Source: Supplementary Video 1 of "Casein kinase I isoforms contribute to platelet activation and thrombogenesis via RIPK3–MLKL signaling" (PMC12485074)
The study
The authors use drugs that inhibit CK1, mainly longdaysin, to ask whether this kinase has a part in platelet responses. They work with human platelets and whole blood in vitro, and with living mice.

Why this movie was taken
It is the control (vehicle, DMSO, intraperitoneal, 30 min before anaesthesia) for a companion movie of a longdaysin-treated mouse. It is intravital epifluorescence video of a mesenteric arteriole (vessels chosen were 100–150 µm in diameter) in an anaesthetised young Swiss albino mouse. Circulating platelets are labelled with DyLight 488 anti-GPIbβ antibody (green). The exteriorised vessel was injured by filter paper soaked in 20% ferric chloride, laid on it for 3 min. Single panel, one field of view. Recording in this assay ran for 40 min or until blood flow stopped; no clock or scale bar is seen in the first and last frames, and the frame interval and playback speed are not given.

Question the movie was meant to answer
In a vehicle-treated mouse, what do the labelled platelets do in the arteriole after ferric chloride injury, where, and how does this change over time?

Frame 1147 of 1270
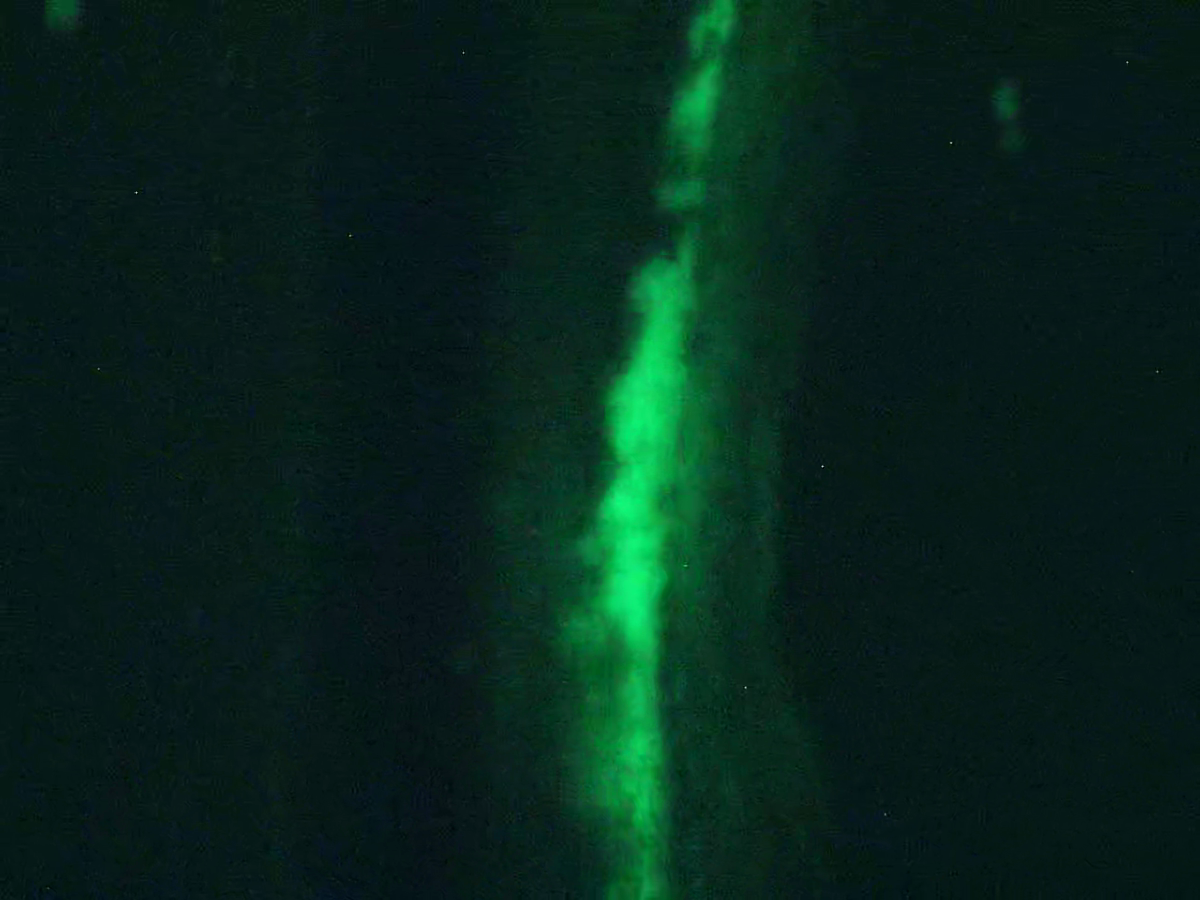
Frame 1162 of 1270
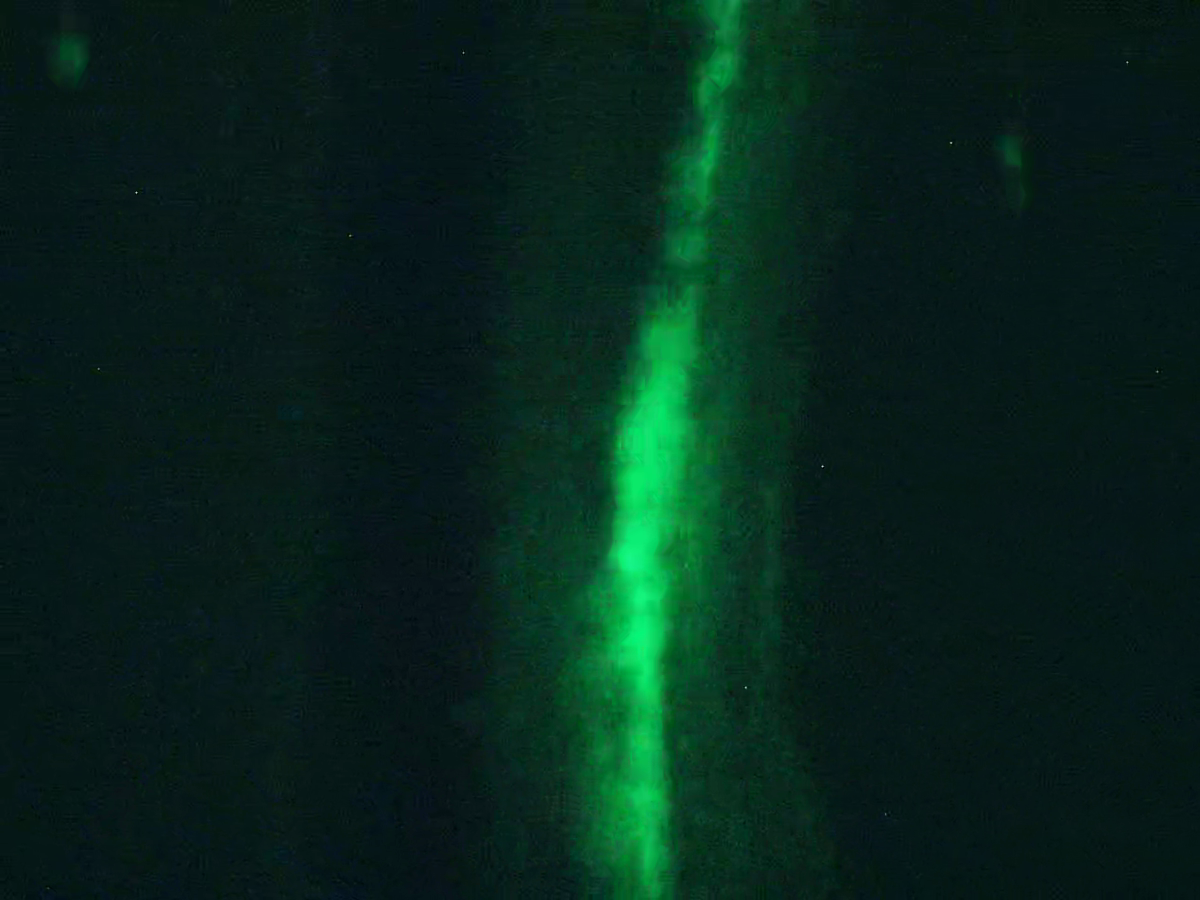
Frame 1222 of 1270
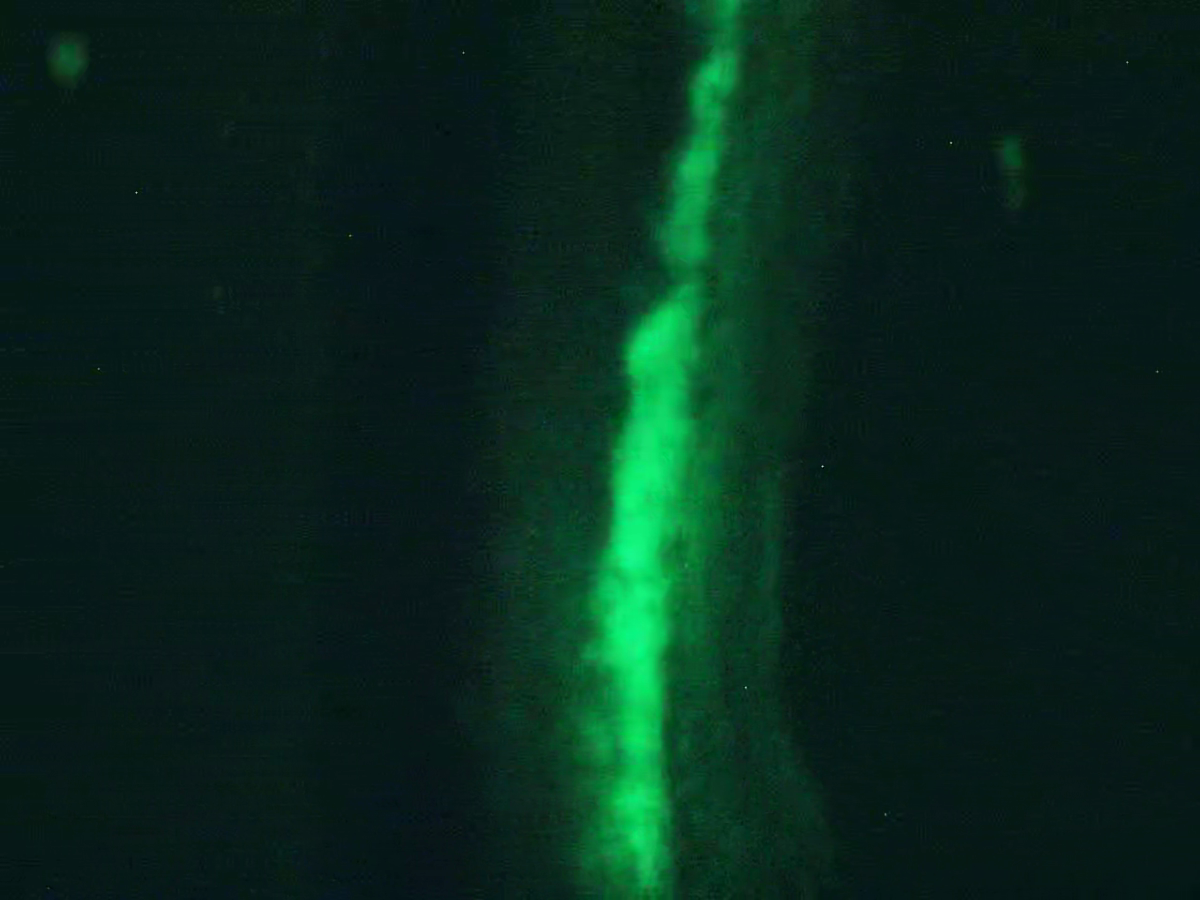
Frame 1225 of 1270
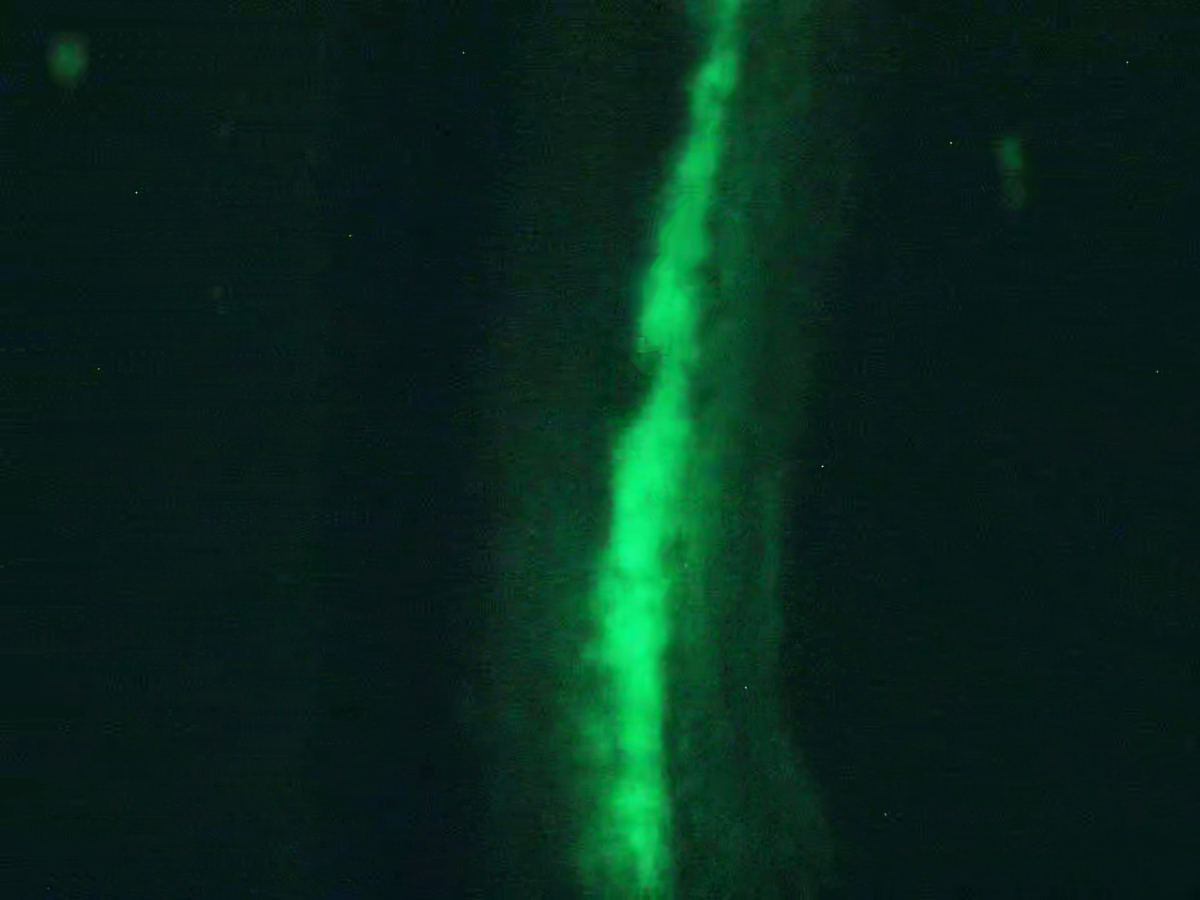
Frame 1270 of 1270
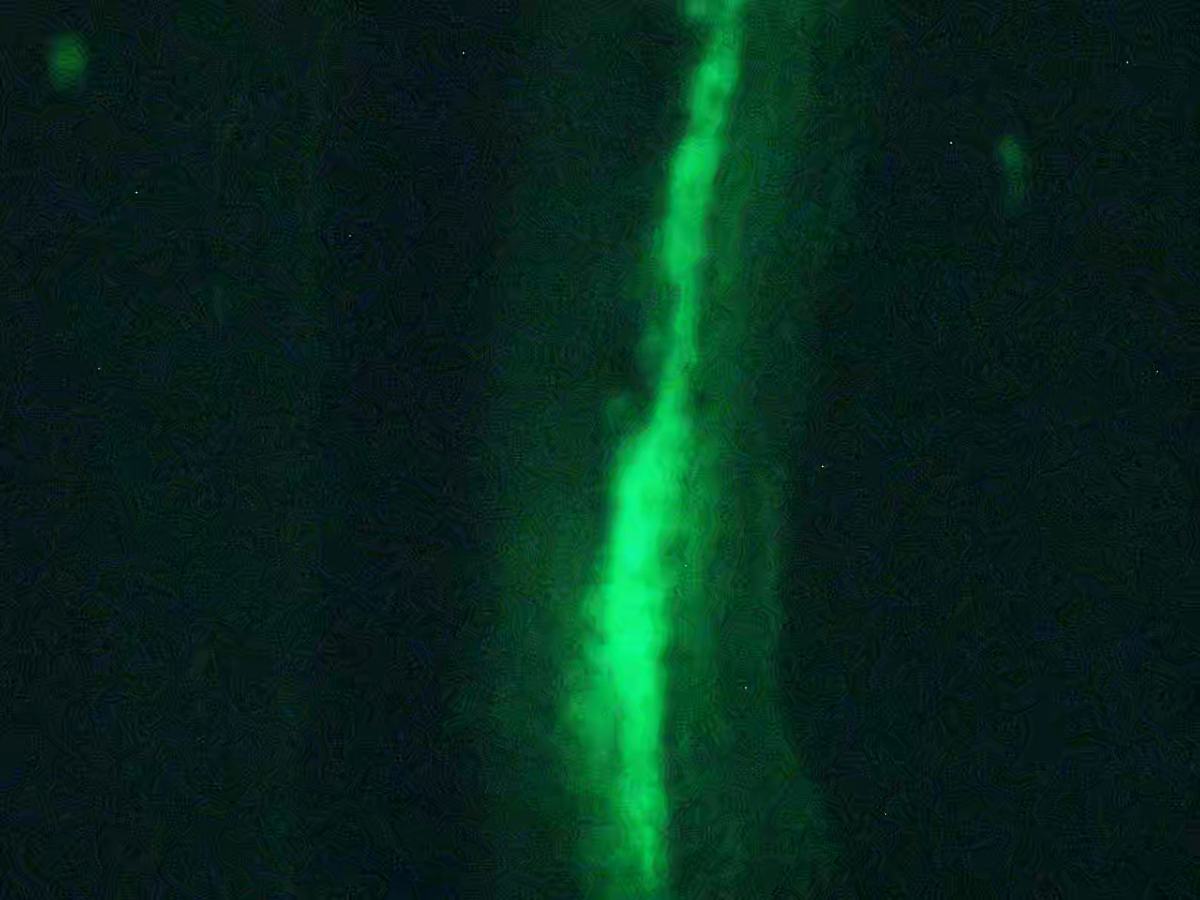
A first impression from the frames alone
A thrombus segment appears to slip along the vessel as a unit. Seen: within two or three frames the old gap is filled and a new notch opens about a tenth of the view's length farther along, with both facing ends displaced the same way. Landmarks outside the vessel, the far column and most of the body stay put. Clot contraction alone should draw the two ends toward each other; shared displacement looks more like one stretch yielding and the body next to it compressing. Inference: a poorly anchored segment slid under flow over a still attached strand, a mechanical failure short of embolisation. Alternatives are independent filling plus loss, or a pause in recording with the same field kept, which still landmarks cannot exclude.

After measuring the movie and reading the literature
Clot piece probably breaks, shifts and re-lodges
In one control mouse, the tapered end of a platelet clot was lost within three movie frames while a similar amount of platelet signal appeared just along the vessel and filled a gap; the likeliest but unproven reading is that a piece broke off, moved and stuck again, then wore away.

The decisive tests are missing or undecided. Fine texture does not carry across the event, and a flipped cap or smooth blob fits the gained signal as well as the real cap. Intermediate frames, timestamps and arteriolar flow were not available. That the same material moved is therefore inferred.

What is seen is one clear event in one control mouse. Late in the movie a narrow gap separates the main platelet body from a thinner column above it. Between frames 1222 and 1225 this gap fills and a new notch opens below it. The event region changes by 14.1 grey levels, against 1.0-2.8 in the other steps from 1168 to 1270, while the rest of the thrombus and the background change no more than usual. Patches on both sides stay in register, so this is not a stage shift.

Signal is lost from the left shoulder of the body and gained about 97 px up the image. Gain and loss are of similar size, +433k and -320k, though gain is about a third larger. A strand on the right survives under the lost shoulder. So the notch moved down because signal moved up. The first reader's idea of a segment slipping over a strand is kept as likely; the idea that the column yielded and the body was compressed is not supported.

I favour a piece that broke off and re-lodged (about 65%). The alternative is independent loss and capture within three frames (about 22%). Abrupt losses are common: 13 loss-only events in the main movie and 23 in the other, by a strict filter. Abrupt gains alone are few and small: 2 and 4. In the looser scans the largest gain-only area is 93 px in the main movie and 236 px in the other, against 1299 px here. A short recording pause cannot be excluded.

The gained signal was gone by about frame 1264. Repetition is thin: one large but unbalanced pair in the last three-frame step, and one small pair in the longdaysin movie; another pair there points the opposite way. Creep measurements are mixed in sign. Direction relative to flow, cause and any drug effect are untested.

The source text passages and Fig. 5 do not report or plot this; the 20 min panel resembles the earlier state. Detachment is well known, and a simulation shows pieces peeling, lodging briefly and moving on. What remains is one apparent in vivo case of a known kind.

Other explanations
1. Independent loss of the shoulder plus independent filling of the gap within three frames (about 22%). For: loss-only events are common (13 and 23), texture is not conserved, gain exceeds loss. Against: adjacency, simultaneity, rough balance and no unpaired gain of similar area.
2. Pause or splice with the same field (about 8%). For: no clock; edits or jumps elsewhere (133, 277, 355, 640, 760, 1054, 1150-1162). Against: the rest of the body changed no more than in an ordinary step (0.73). A short pause cannot be excluded.
3. Contraction or spasm (about 3%). Against: flanking segments static; no direct test.
4. Stage shift, focus, exposure or codec artefact (about 1%). Against: zero shift elsewhere, new shape persists. Codec smearing may explain part of the texture loss; this was not tested.
5. Reader's downward slip with body compression (about 1%). Against: flanks still, signal moved the other way.

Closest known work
Nearest: PMC10275038 (opened), a simulation of occlusive arterial thrombosis. Pieces peel from the upstream end, lodge briefly in the stenosis, then are pushed on. Same sequence; differs as a model of a stenosis. What is left as new is one apparent in vivo example in a mouse mesenteric arteriole with a rough signal budget.
PMC5576334 (opened): mouse carotid injury; unstable thrombi in beta3 DiYF mice detach and are washed away. Detachment is the same; no short-range re-lodging in passages read.
PMC2853564 (opened): emboli counted after plaque rupture, more with P2Y12 block. Embolisation only.
PMC7224566 (opened): thrombus deformation and emboli model; says quantitative in vivo information is lacking.
PMC9629830 (opened): same laboratory and assay; no such event in passages read.
PMC3733958 (opened): nothing relevant in passages found.
PMC3788741, PMC8745592: search results only.

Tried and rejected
- Block matching at the notch gave about +100 px down, r 0.80-0.88: it follows the notch outline, and conflicts with where signal was lost and gained.
- Forward warp (r 0.89) fails its flipped and Gaussian controls; not used as evidence.
- Slow creep is not clean support for a steady upward force: in 1054-1147 most half-res rows 155-330 moved 7-16 px up, but rows 105 and 130 read +22 and +6 px down; in 1225-1267 rows 130-155 read 27-34 px up while rows 205-230 read 9-12 px down. It is dropped as support.
- Multi-site shifts at 649-667 (main) and 853, 1069, 1141-1153, 2047-2065 (other) look like field motion; not counted. Small pairs at 736 and 757 (near an edit) not counted. The 2035 pair, directed down, is listed as against.
- Flow direction could not be read; drifting blobs at 247-331 appear to lie in the neighbouring vessel.
- An earlier draft compared full-res with half-res sums ('fifty times smaller'); this was wrong and is replaced by areas in the same units.

